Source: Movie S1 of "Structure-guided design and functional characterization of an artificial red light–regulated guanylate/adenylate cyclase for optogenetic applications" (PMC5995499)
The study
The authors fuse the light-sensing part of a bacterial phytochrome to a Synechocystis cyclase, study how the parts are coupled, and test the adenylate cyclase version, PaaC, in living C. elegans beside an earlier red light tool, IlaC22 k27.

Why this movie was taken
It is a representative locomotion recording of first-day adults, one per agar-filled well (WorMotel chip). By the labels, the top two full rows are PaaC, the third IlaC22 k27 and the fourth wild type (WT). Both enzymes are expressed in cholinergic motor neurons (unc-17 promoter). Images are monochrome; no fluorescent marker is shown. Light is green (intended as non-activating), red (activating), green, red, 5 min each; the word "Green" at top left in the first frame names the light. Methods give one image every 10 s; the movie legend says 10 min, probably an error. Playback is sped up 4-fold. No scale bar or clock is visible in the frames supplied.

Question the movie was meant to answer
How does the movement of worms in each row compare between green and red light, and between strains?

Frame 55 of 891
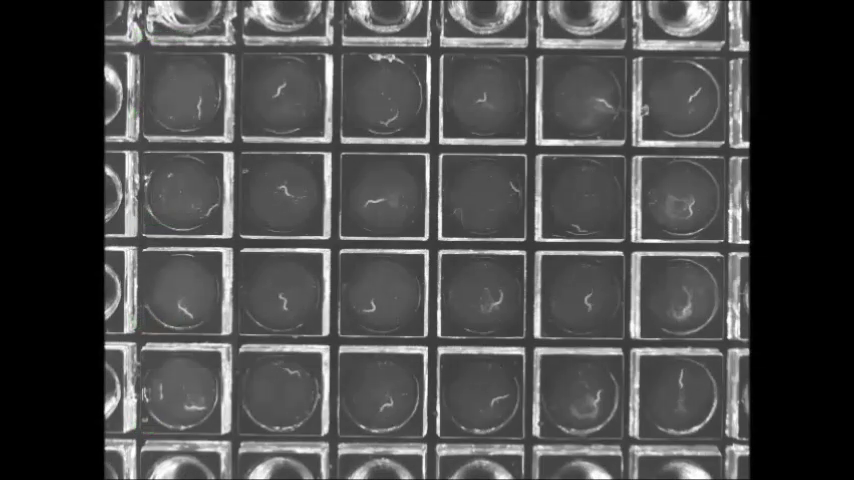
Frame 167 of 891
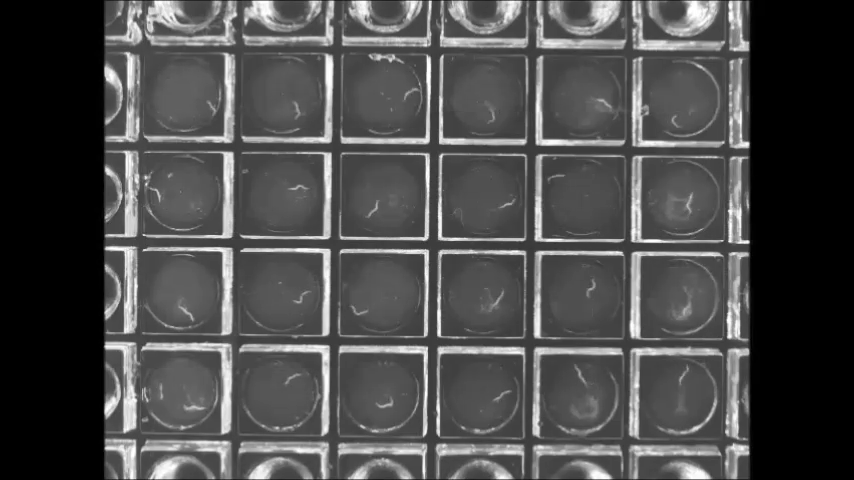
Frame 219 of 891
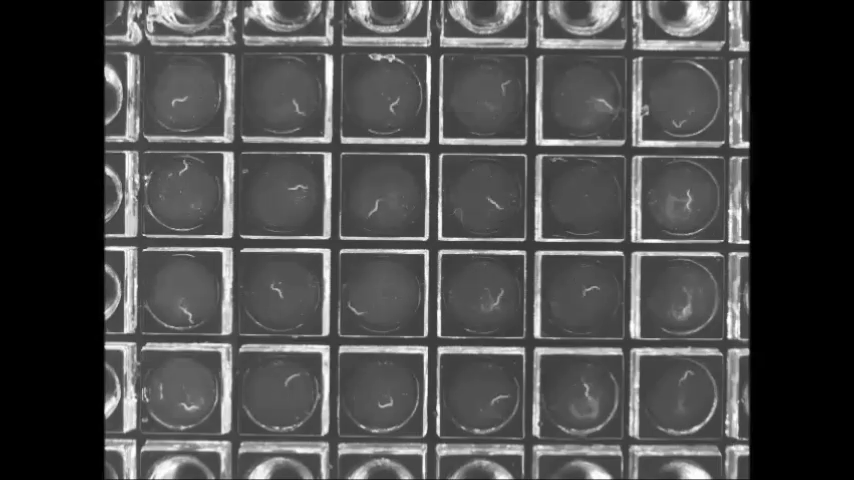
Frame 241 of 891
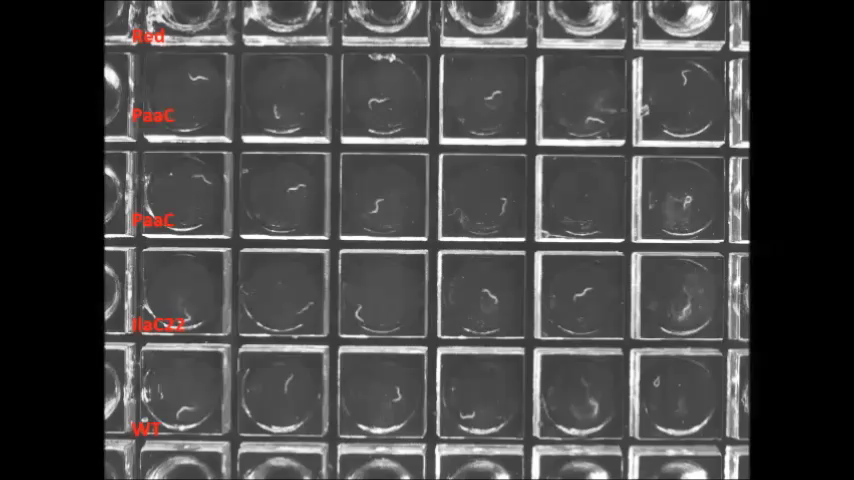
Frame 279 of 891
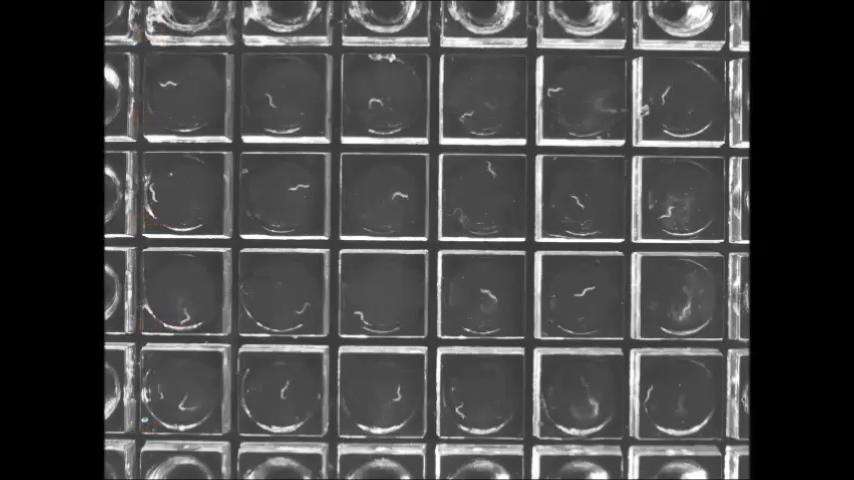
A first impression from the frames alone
Two long-resting PaaC worms relocate mainly in the later part of both red periods. Seen on the sheets: the rightmost worm of the lower PaaC row stays on its patch through the first green period (3-219) and early red (377-437, 228-254). It shifts roughly a body length between 254 and 279, stays local through the second green period, then wanders around the patch from about 785. The second worm settles by about 102 and holds its place until 304-355. It then holds one place from 445 to about 709, and departs by 721. In true order these starts are roughly 2.5 and 3.5 min into the first red, and roughly 2.5 and 1 min into the second. Inference: low-baseline worms may report cAMP-driven release more cleanly than habitual roamers, whose movement dominates the strain mean and is already high in green. They were picked after viewing, so chance is a serious alternative.

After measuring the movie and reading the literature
Resting worms stir under red, controls too
Two quiet worms carrying a red-light-activated enzyme shift position during red light, but only one moves as described, and all five equally quiet normal worms on the same plate also moved in the first red period, so this movie cannot credit the enzyme.

The question is whether two resting PaaC worms reveal a delayed, red-driven release from rest that the strain average hides. The decisive tests (dead enzyme, all-green record, sham switch, repeats) are not in this file, so the cause is untested. What can be tested, wild-type dwellers, goes against the claim.

I first repaired the time axis. The movie has 119 distinct stills, and the first red block is played in rotated order; worm positions are continuous only if frames 361-441 precede 227-359. The first reader had this right.

One of the two worms behaves as described. The rightmost worm stays near its patch in both greens, moves about a body length 2.5 min into red, and leaves 2 min into the second red. It is restless from about a minute into the first red, so the delay is in displacement, not arousal. The second worm never travels a full body length in any block. Its largest settled shift is in the first green, and its second-red movement starts at 40-60 s. A shared late timing is not there.

I then chose dwellers from the first green alone: 6 of 12 PaaC and 5 of 6 wild type. Activity over green, red, green, red is 15, 42, 27, 40 and 13, 45, 20, 29. In the first red, 5 of 5 wild-type and 5 of 6 PaaC dwellers shift more than about half a body length; in the second, 3 of 5 and 4 of 6. The strain difference is about zero, with an interval of about -14 to +14 changed pixels against a rise of about 18. Higher contrast in red does not explain the rise.

Several results limit my own reading. The wild-type rise is mostly in the first cycle, where choosing quiet worms favours any increase. Neither strain's second-cycle rise is significant (p=0.31 each). Shifting all worms together in time weakens the red excess to p=0.034 in wild type and 0.068 in PaaC. Whole-body departures are slightly commoner in PaaC. So I claim no general wild-type response to red, only that these PaaC dwellers cannot be told from their wild-type neighbours on this plate.

Ordinary dwelling-to-moving switches, selection after viewing, and perhaps disturbance at light changes are the likely account (inference). The paper's means over 216 PaaC and 108 wild-type animals do show a larger PaaC response, and light-driven cAMP in cholinergic neurons is known to raise speed with bPAC. What remains new is one worm's anecdote.

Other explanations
1. PaaC-made cAMP releases these dwellers after minutes. For: b6 leaves in both reds, stays in both greens, and at >19 px no WT well matches (0 of 6); the paper's PaaC mean rises about 45% in red (1,095 to 1,585) against about 18% in WT (read off Fig 6B). Against: 1 of 12 PaaC wells shows it; WT3 matches at >12 px; b2's largest settled shift is in green; dweller a5 moves in red 1 and green 2 but not red 2; no common latency (red 1 PaaC 3, 11, 4, 16, 15 stills; WT 21, 26, 7, 5, 5). About 15%. Movement seen, cause untested.
2. Light switch, handling, heat, or an unrecorded gap. For: 5 of 5 WT dwellers move in red 1; several worms jump 30-70 px across block boundaries (some jumps may be tracking errors). Against: registration finds no plate displacement, and WT barely rises in cycle 2. Not separable; may contribute.
3. Spontaneous switching plus selection. For: PaaC dwellers depart in 3 of 6 cases in each green block; dwellers' activity also rises in green 2 without red (PaaC +12, WT +7). Against: common-shift test leaves a modest red excess. Likely main contributor.
4. Image artefact (contrast, labels, compression). Not the main cause: labels masked, threshold rescaled, montages show real movement.

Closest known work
Nearest: PMC5995499 (passages opened): same experiment, red rise in strain means; resting worms not treated separately. Left as new: only an anecdote of one worm (b6).
PMC10752585 (passages opened): wild-type worms alternate dwelling and roaming over minutes, and lawn leaving arises from roaming; same kind of event, no cyclase; its no-retinal light controls do not roam more, under a different light, which counts against a general light effect.
PMC12088594 (passages opened): bPAC in cholinergic motor neurons raises crawling speed; same logic, blue-light tool, averages.
PMC5484621 (passages opened): WorMotel pixel-change assay; different question, and red LEDs are its routine imaging light.
PMC2762077, PMC3610905 (abstracts in search only): two-state roaming/dwelling and intermediates.

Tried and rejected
Unmasked pixel counts were inflated in column 1 by fading labels; masked in a check. Tracking of IlaC well 6 and some left-column stills is unreliable (up to 11 missing stills). The quiet-at-entry test had too few cases. Independent-shift p values were too generous and are replaced by common shifts. The PaaC-WT comparison depends on cut-off at the extremes: -12 px at <15 (2 PaaC, 3 WT), +5 at <40; all intervals include zero. Sixty-second displacement rises in red 1 (PaaC 6.2 to 12.2, WT 3.0 to 12.0 px) but hardly changes in cycle 2 (PaaC 10.1 to 8.9, WT 9.0 to 10.2), so it does not support a repeated red effect in either strain. Searches for wild-type red/green responses and the original IlaC paper gave nothing usable.

